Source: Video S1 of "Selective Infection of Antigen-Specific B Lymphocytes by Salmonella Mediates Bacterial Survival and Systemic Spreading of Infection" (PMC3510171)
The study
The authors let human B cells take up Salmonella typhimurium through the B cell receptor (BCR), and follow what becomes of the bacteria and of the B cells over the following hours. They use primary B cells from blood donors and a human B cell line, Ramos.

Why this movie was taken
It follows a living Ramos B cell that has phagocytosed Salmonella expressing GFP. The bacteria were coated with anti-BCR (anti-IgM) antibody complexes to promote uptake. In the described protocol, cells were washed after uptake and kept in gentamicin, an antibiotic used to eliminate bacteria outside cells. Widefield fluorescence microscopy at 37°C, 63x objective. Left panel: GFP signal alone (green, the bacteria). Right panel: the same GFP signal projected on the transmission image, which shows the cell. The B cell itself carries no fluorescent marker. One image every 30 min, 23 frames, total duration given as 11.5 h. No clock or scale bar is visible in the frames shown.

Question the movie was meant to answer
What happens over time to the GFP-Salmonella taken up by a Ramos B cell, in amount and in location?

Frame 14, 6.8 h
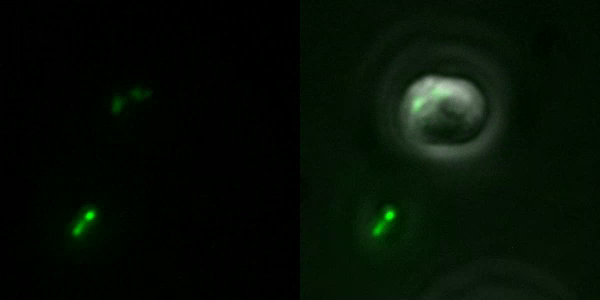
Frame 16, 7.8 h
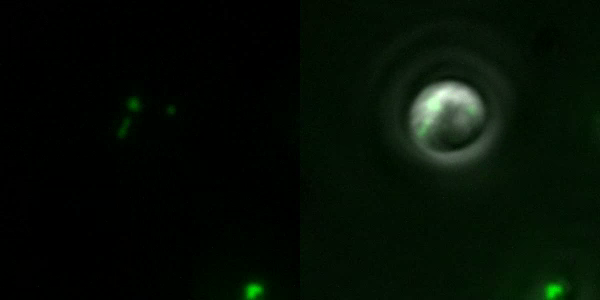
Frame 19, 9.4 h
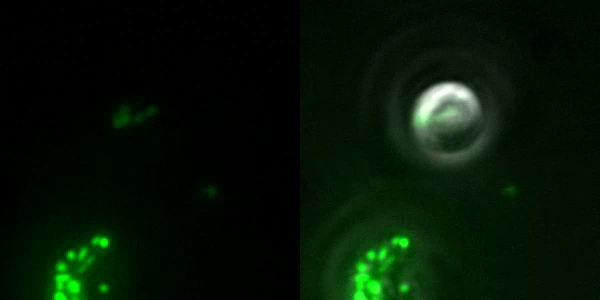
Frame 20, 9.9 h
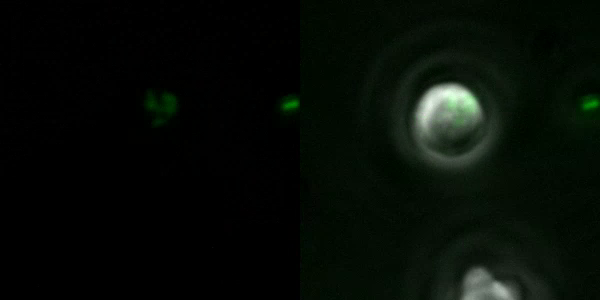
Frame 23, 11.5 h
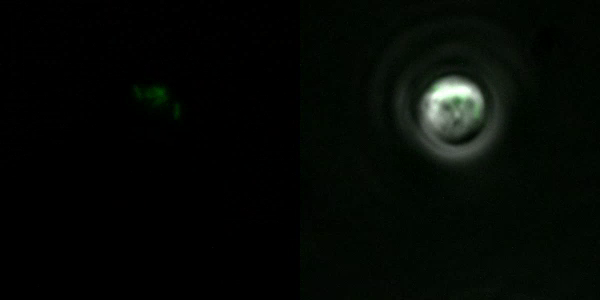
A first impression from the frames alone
A neighbour holds a dozen or more very bright Salmonella while the followed cell stays at a few dim rods. Seen: at 9.4 h a pale, low-contrast neighbour carries at least a dozen bright bodies, many along one side of its outline. The followed cell, in the same exposure, has about four to six dim rods. Inference: restraint of growth may be a state of each B cell that is lost in some cells, perhaps when the host dies, since this neighbour lacks the refractile look of the followed cell. It could instead have taken up more bacteria at the start, or bacteria may have stuck to its outside. Its earlier history is not seen.

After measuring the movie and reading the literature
One pale neighbouring cell carries many bright Salmonella
In a single frame, one faint, possibly dead neighbouring cell carries at least eleven bright bacteria while the followed cell has a few dim ones; this fits growth that the paper already reports in this cell line, and the snapshot cannot show how the load arose.

The tests that would decide this finding, a death dye, an outside-only stain and the earlier history of the neighbour, cannot be run on this movie. What exists is one loaded cell in 1 of 23 frames.

That snapshot is real. At 9.4 h a pale round cell at the lower left edge carries at least 11-12 separate GFP bodies. The followed cell in the same frame has 3 resolved peaks, or about 4-6 rods by eye. Its transmission signal is normal while the neighbour's is low (median 92 against 14), so this is not frame-wide scaling. A circle fitted to the neighbour's halo puts all 12 peaks at 4-35 px, within an edge ring near 38 px; this fits bacteria inside or on the surface. The 8.5-fold GFP total is not a count, because bodies are also brighter and pixels saturate.

The reader's frame range fails: the frame 18 edge and frame 20 lobed cell are bright with little GFP, and cannot be identified with the frame 19 cell.

The reading that restraint is lost here uses the wrong contrast. The followed cell is the paper's example of growth, 2 to 5 bacteria. Ramos CFU and GFP rise about twofold and lux about 4.4-fold. The paper places restraint in primary B cells. My own trace of the followed cell supports only modest growth: mostly 15-20k early, 24-33k late, but 20k in the last frame.

A link to death is published for primary B cells. In Video S3, GFP jumps from about 12k at frame 23 to 249k at frame 31. Against a tight link, it had already risen from about 4k to 12k, and the jump comes nearly 10 h after the stated onset of apoptosis. Infected primary B cells stayed viable in Fig 3D.

Best explanation, about 50%: a dead or dying Ramos cell with multiplied bacteria. Death, position and division are all inferred. Rivals: outside attachment 18%, a live cell at another focus 16%, high uptake 13%, artefact 3%. The loose body in the same frame is dim (45), so brightness does not favour attachment.

Uneven Salmonella loads are known in HeLa and growing and non-growing subsets in mouse B cells; growth inside dead hosts is known for M. tuberculosis. One targeted search found no Ramos per-cell distribution. What remains new is one undescribed cell. Tracking many Ramos cells with both stains would settle it; interest is low.

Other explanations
1. Bacteria stuck to or colonising the outside of a dead cell: about 18%. For: many lie on one side; loose bodies appear from about 5.8 h, some as bright (up to 242). Against: 12 of 12 peaks project within about 35 px of a 38 px edge ring, though that also fits surface bacteria seen from above; medium holds 10 µg/ml gentamicin. The loose body in the same frame is dim (45), so the brightness argument for this rival is weak. Not excludable.
2. Living Ramos cell with ordinary growth, pale because of focus or height: about 16%. For: growth in Ramos is published (2 to 5 in one cell, about 2x mean GFP, 4.4x lux at 8 h); the neighbour has a dark edge ring and halo unlike the followed cell, which a focus difference could give. Against: its bacteria are sharp.
3. High uptake at the start: about 13%. For: 20 bacteria per cell were offered. Against: only 9.4% of positive primary B cells held 3 or more at 0 h; no Ramos distribution given. Not excludable.
4. Display or exposure artefact: about 3%. The followed cell has its usual brightness in the same frame.

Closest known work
Nearest: PMC3510171 (source, opened): same culture; growth in Ramos, and growth in a primary B cell after apoptosis. Left as new: only that 1 pale Ramos neighbour holds 11-12 or more bodies in 1 frame.
PMC3374820 (opened): HeLa cells at 8 h hold from under 10 to over 100 Salmonella, about 11% hyper-replicating, with propidium iodide; same uneven load, epithelial host.
PMC12130668 (opened): replicating and non-replicating Salmonella in mouse splenic B cells; population reporter, not counts per live cell.
PMC5319838 (opened): M. tuberculosis grows in dead macrophages and is controlled in live ones, timed with a death dye; other bacterium and host.
PMC3427505 (opened): uneven Salmonella counts per macrophage from uptake; supports the uptake rival.
PMC4240163 (opened): review; few bacteria in B cells, citing Souwer.

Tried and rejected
Linking the frame 18 edge, frame 19 cell and frame 20 lobed cell: unproven. Mask-based followed-cell trace and its 2.7x ratio: mask failed in frames 5-6. Integrated ratio as a count: saturation, glow and brighter single bodies. Brightness as a sign of external bacteria: not kept, the same-frame loose body (45) is dimmer than the followed cell (70). Halo-circle fit as an inside/outside test: bodies fall within the outline but surface bacteria would too. Display scaling. A Ramos per-cell distribution in print: one targeted search, none found.

